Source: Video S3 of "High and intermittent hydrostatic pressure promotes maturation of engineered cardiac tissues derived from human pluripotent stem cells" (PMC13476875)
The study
The authors build engineered cardiac tissues from human iPSC-derived cardiomyocytes, endothelial cells and mural cells in collagen I and Matrigel, cast in PDMS molds. They expose them to intermittent hydrostatic pressure (50 kPa, 1 h/day for 3 days, after 2 weeks of culture) and test its effects on the tissue.

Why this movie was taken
It is part of the functional test under electrical pacing. By file order it shows a tissue after pressure training; Video S2, the untrained control, has the same format, so this assignment is not certain. It is a single light-microscopy view, with no fluorescent marker described. Pulses are 30 V peak-to-peak, 4 ms wide. The pacing interval is shortened from 1000 ms (1 Hz) to 700 ms; printed text gives stimulation off or on and the interval. These numbers are pacing intervals, not a clock. Structures are not labelled; scale, frame rate and iPSC line are not stated for this movie.

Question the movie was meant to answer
How does the tissue's contractile motion respond, if at all, when the pacing interval is changed?

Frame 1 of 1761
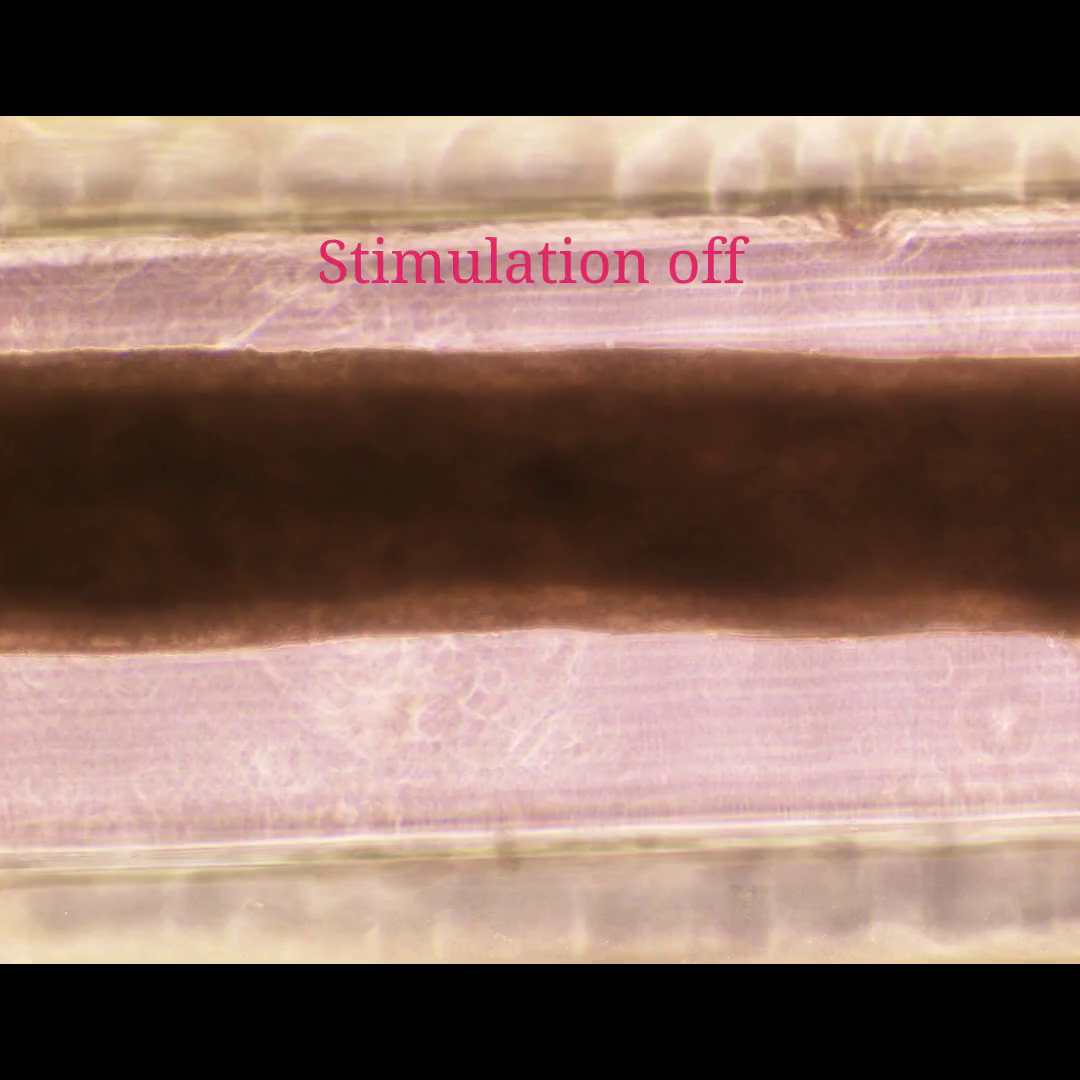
The engineered cardiac tissue is a dense cord of human iPSC-derived cardiomyocytes mixed with endothelial and mural cells in collagen I and Matrigel. The cord is too thick to transmit much light, so its core looks almost opaque and only the thinner rims show granular texture. It stands clear of both walls of what is probably the PDMS trough, as expected when cells pull on a collagen gel and compact it between anchored ends; those ends lie outside this view. Faint rounded and fibrous material on the trough floor may be stray cells or matrix.

In such tissues, gap junctions carry each action potential from cell to cell, calcium enters and triggers further release from the sarcoplasmic reticulum, and myosin shortens the sarcomeres; calcium reuptake then allows relaxation. Some iPSC-cardiomyocytes also fire spontaneously. Field pulses will test whether the cord follows an imposed rhythm as the interval shortens from 1000 to 700 ms, leaving less time for electrical recovery and calcium clearance.

The label reads stimulation off, so any beat now would be the tissue's own. The margins are smooth and intact, but one frame cannot show whether the cord is resting or mid-beat, nor reveal cell alignment or any effect of pressure training.

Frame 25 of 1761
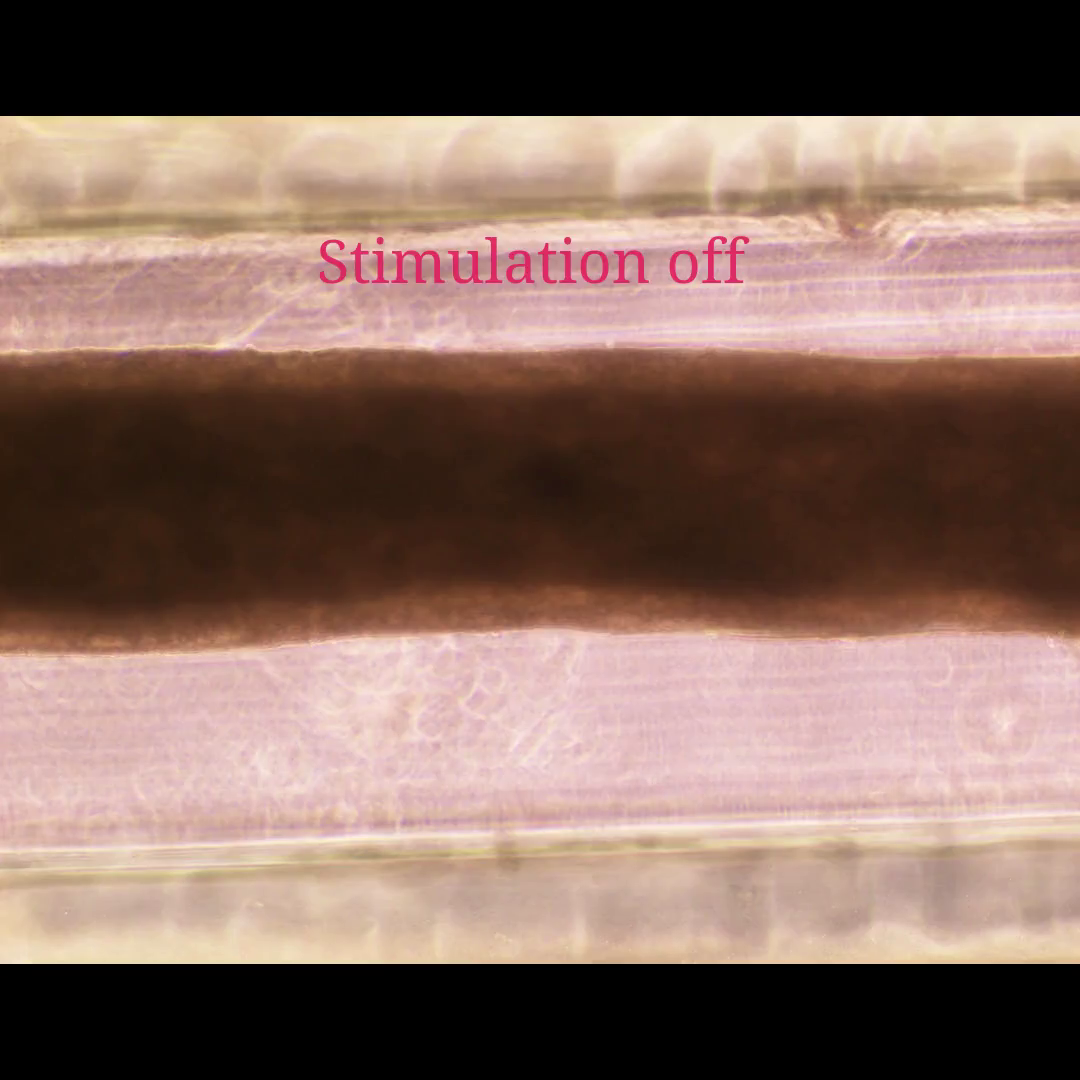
The cord shows no contraction in the moments sampled here. With stimulation still off, both margins, the granular rim and the small irregularities along its edge hold the same positions relative to the trough, so the cardiomyocytes are most likely in diastole between spontaneous beats, or electrically quiet. In that state cytosolic calcium is low and few myosin cross-bridges are cycling, while the compacted collagen and the mural cells probably carry a steady passive tension that keeps the cord straight.

This makes it likelier that the first frame showed the resting shape, which becomes a baseline for judging paced shortening. The stretch is brief and its duration unknown, so it cannot show that the tissue lacks its own rhythm: a slow pacemaker could have a longer pause than this, and a very short twitch could fall between sampled moments.

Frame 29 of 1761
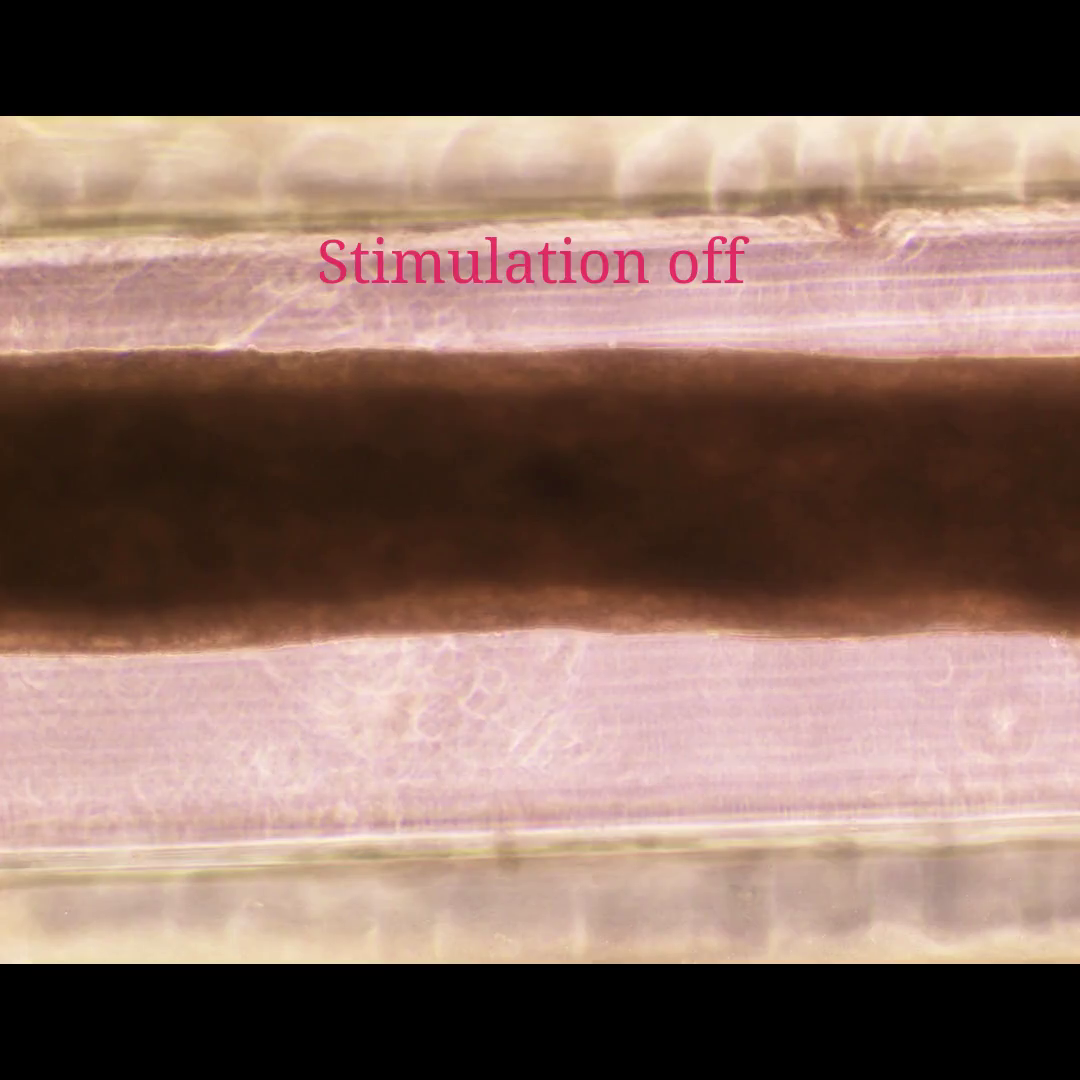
The cord appears to begin a contraction of its own while stimulation is still off. Small irregularities on both margins and granules in the rim slide slightly along the long axis, all in the same direction, while the marks on the trough floor stay put, so the tissue itself is moving. The simplest reading is the onset of a spontaneous beat: some cardiomyocytes have probably reached threshold, and the calcium transient that follows lets myosin pull neighbouring tissue along.

The cord's width and its sideways position barely change yet. If its ends are anchored, as is likely, overall shortening would be limited, and a region that shortens earlier or more strongly would draw weaker or later regions toward it. The slide therefore hints that activation starts beyond one end of the view, but the pacemaker site cannot be located, because mechanical pull travels with the motion and the ends are unseen.

This favours a pause between beats over electrical silence for the preceding still period. Only the first few frames of the movement are seen, so its full size is unknown, and recoil to the resting position would confirm a beat rather than passive drift.

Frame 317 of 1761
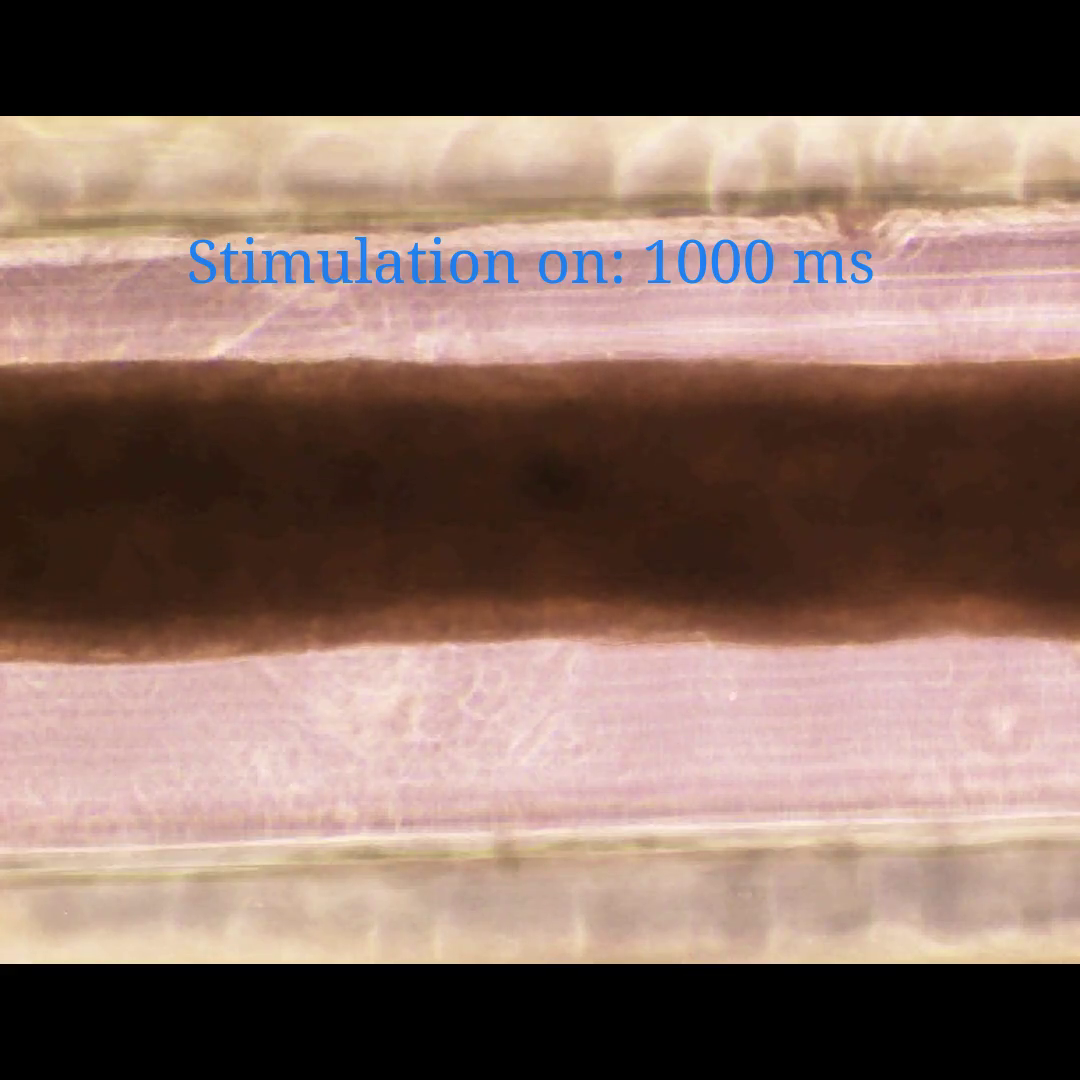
The cardiomyocytes are now contracting in regular, complete beats under 1000 ms pacing. Before pacing, the slight shift grew within a few frames into a full stroke and recoiled, and another followed about 51 frames later, so the tissue has a slow rhythm of its own. From about frame 157 beats recur every 30 frames. This steady, faster rhythm makes capture likely, although pulses are unmarked and frame rate is unstated.

Each stroke carries the cord toward one wall by about 3% of its width. Both margins shift together, width changes little, and one end of the view moves more than the other. This suggests that shortening pulls a slightly curved, anchored cord sideways. The cord rests for about half of each cycle, so calcium reuptake and relaxation probably finish with time to spare.

The way the tissue shortens also changes. In its own beats it first slides along the cord one way and then back, as expected if activation sweeps in from one end. In paced beats this lengthwise slide is much smaller, which fits field pulses depolarising cells nearly together. One beat just before the train slides in the opposite order and recoils past the resting line; activation may have entered from the other end, perhaps as the stimulator was switched on.

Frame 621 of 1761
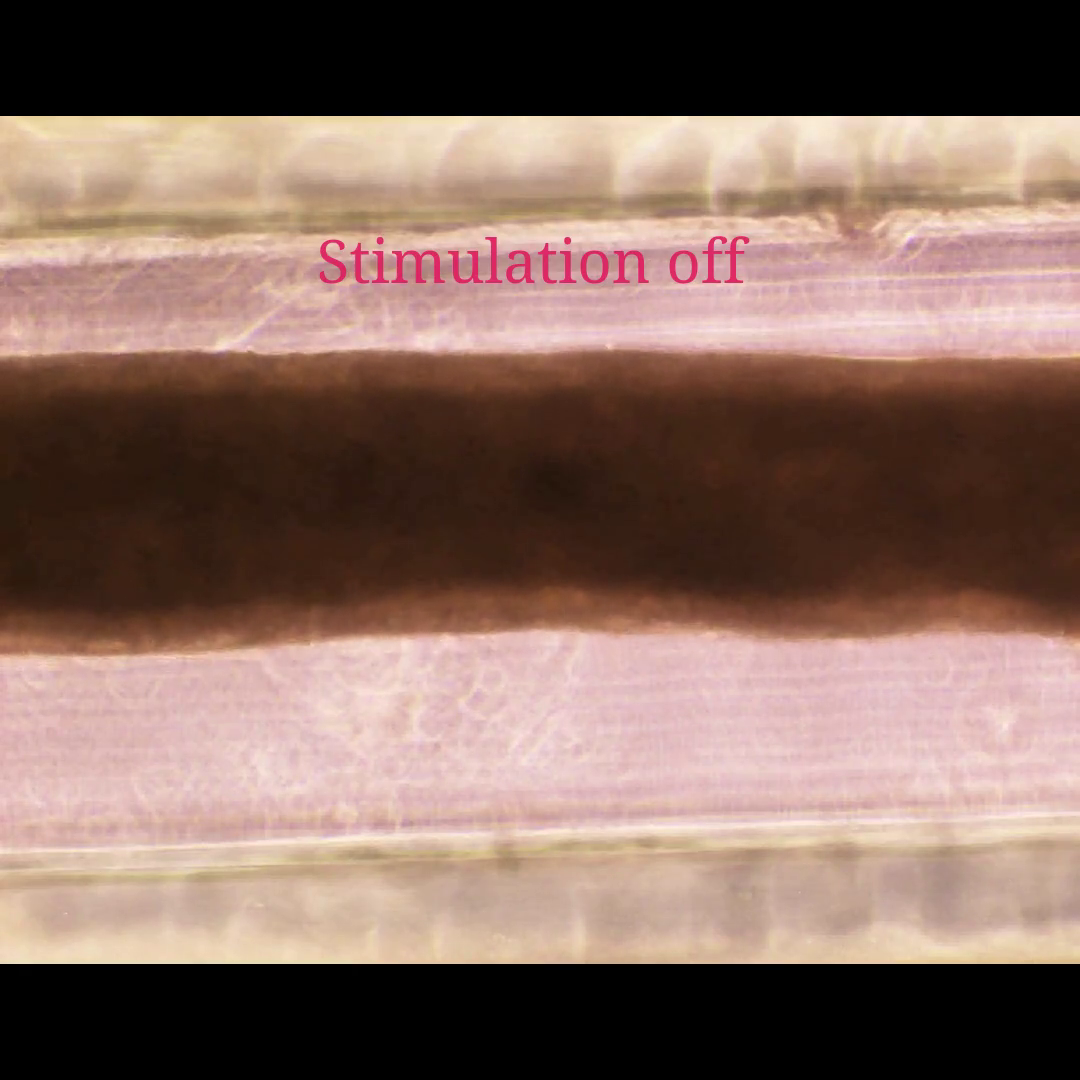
The cardiomyocytes have returned to beats of their own with stimulation off. The 30-frame rhythm continued past frame 460, and one further beat about 28 frames later slid along the cord in the opposite order, like the beat that bordered the start of the train. The cord then stayed at rest until the next contraction, 65 frames after that one, and another followed about 55 frames later; its recoil is nearly complete in the current frame. The unpaced stroke is about as large as the paced one.

With no field to depolarise all the cells, a pacemaker group probably reaches threshold and gap junctions spread the action potential. The large lengthwise slide has returned in these beats, as expected of an activation wave entering from one end. In other iPSC-cardiomyocytes, inward-rectifier current is almost negligible [PMC4315032] and automaticity depends on coupled membrane and calcium clocks [PMC13466060].

The change from a steady 30-frame spacing to long, uneven gaps strengthens the case for capture at 1000 ms. The first gap is longer than the one clean interval before pacing, which resembles overdrive suppression. Relaxation is almost complete: the resting line has crept by only about 5% of a stroke.

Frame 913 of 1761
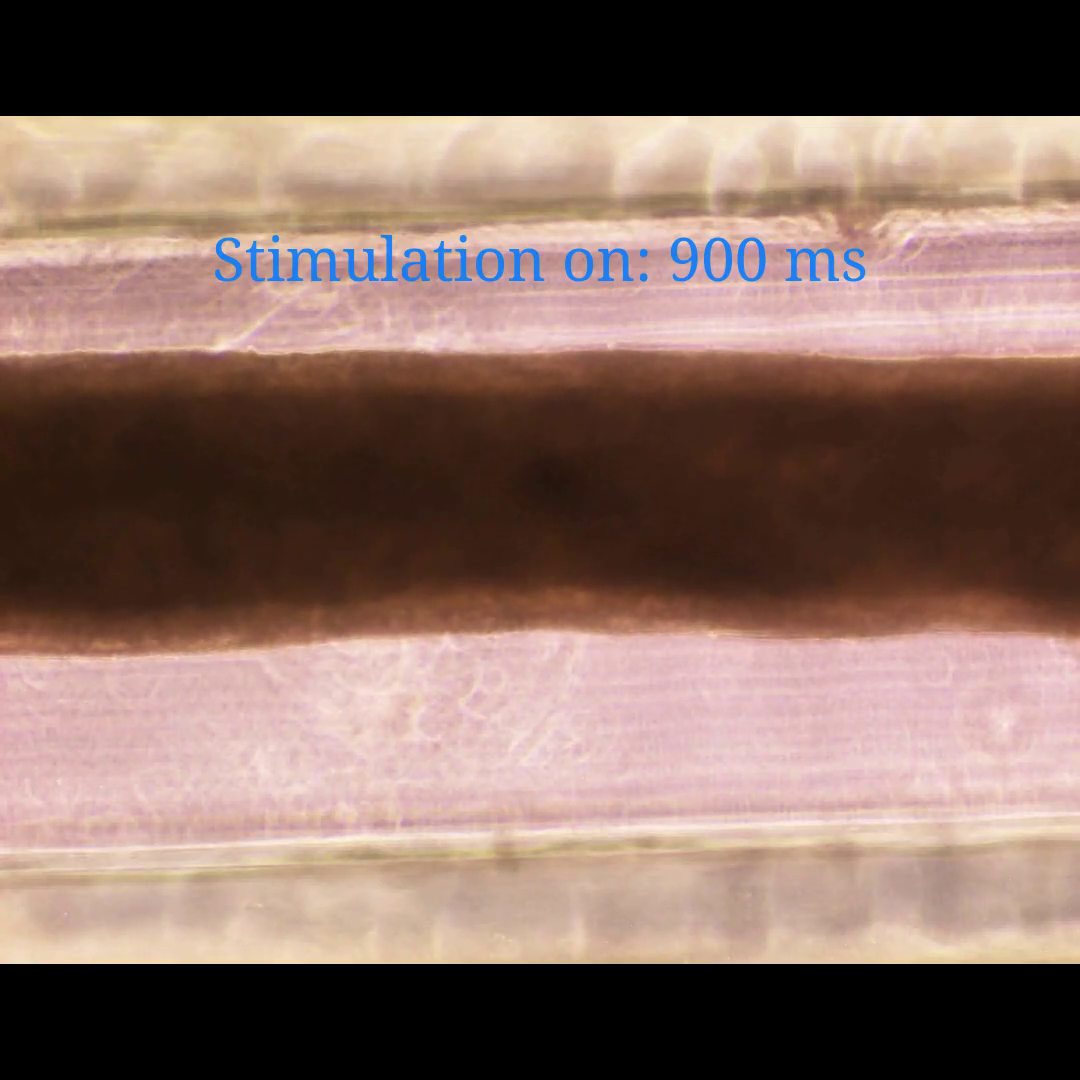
The cardiomyocytes now beat every 27 frames under 900 ms pacing, against 30 frames at 1000 ms. The two spacings have the same ratio as the two pacing intervals, which strongly favours capture without needing the frame rate. The lengthwise slide of the unpaced beats is again mostly lost, as expected if the pulses excite the cells nearly together. As before, one beat bordering the train slides in the opposite order first.

Contraction and relaxation remain complete. Both margins rest, shift together toward one wall, hold near peak displacement for several frames, then recoil mostly within a few frames. The stroke is as large as at 1000 ms, and the resting line lies within about 5% of a stroke of that in the preceding pause, so there is no visible contracture or marked build-up of diastolic tension.

Removing 100 ms from the cycle therefore seems to leave enough time for repolarisation, sodium and calcium channel recovery and calcium clearance. The rapid return probably combines calcium reuptake by SERCA, extrusion by sodium–calcium exchange and elastic recoil of stretched collagen and anchors. The clear rest between strokes, still nearly half the cycle, suggests that diastole has some reserve.

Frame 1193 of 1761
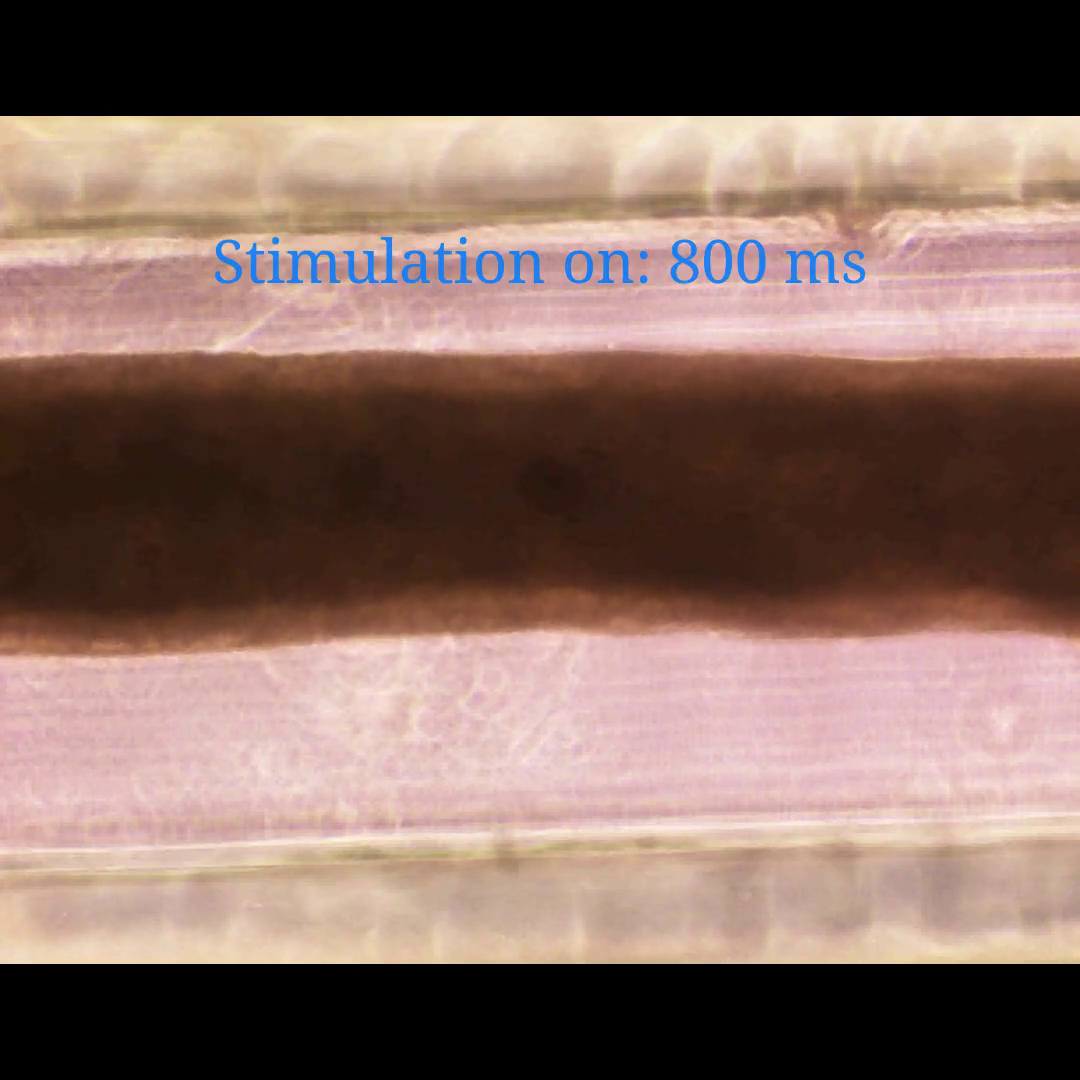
The cardiomyocytes have left 900 ms pacing, gone back to their own slow rhythm, and now beat faster again under 800 ms pacing. The 27-frame rhythm ended with one beat near frame 950 that slid along the cord in the reverse order. A pause of about 70 frames followed, then two unpaced beats about 61 frames apart with the large lengthwise slide of spontaneous activation. Another reverse-order beat preceded the new train, whose first two upstrokes are about 24 frames apart.

That spacing continues the proportion set at 1000 and 900 ms, so the tissue is most likely following the pulses. The long gap after pacing again exceeds the interval seen before any pacing, as it did after the first train.

Each 800 ms beat still completes contraction and relaxation. The cord moves sideways within a few frames, stays near peak, then recoils more gradually, with both margins together and little lengthwise slide. The fast upstroke suggests nearly synchronous excitation and calcium release; the slower return probably reflects calcium removal, cross-bridge detachment and elastic recoil. The cord rests briefly before each stroke, only slightly off its earlier resting line, so relaxation has not yet become limiting.

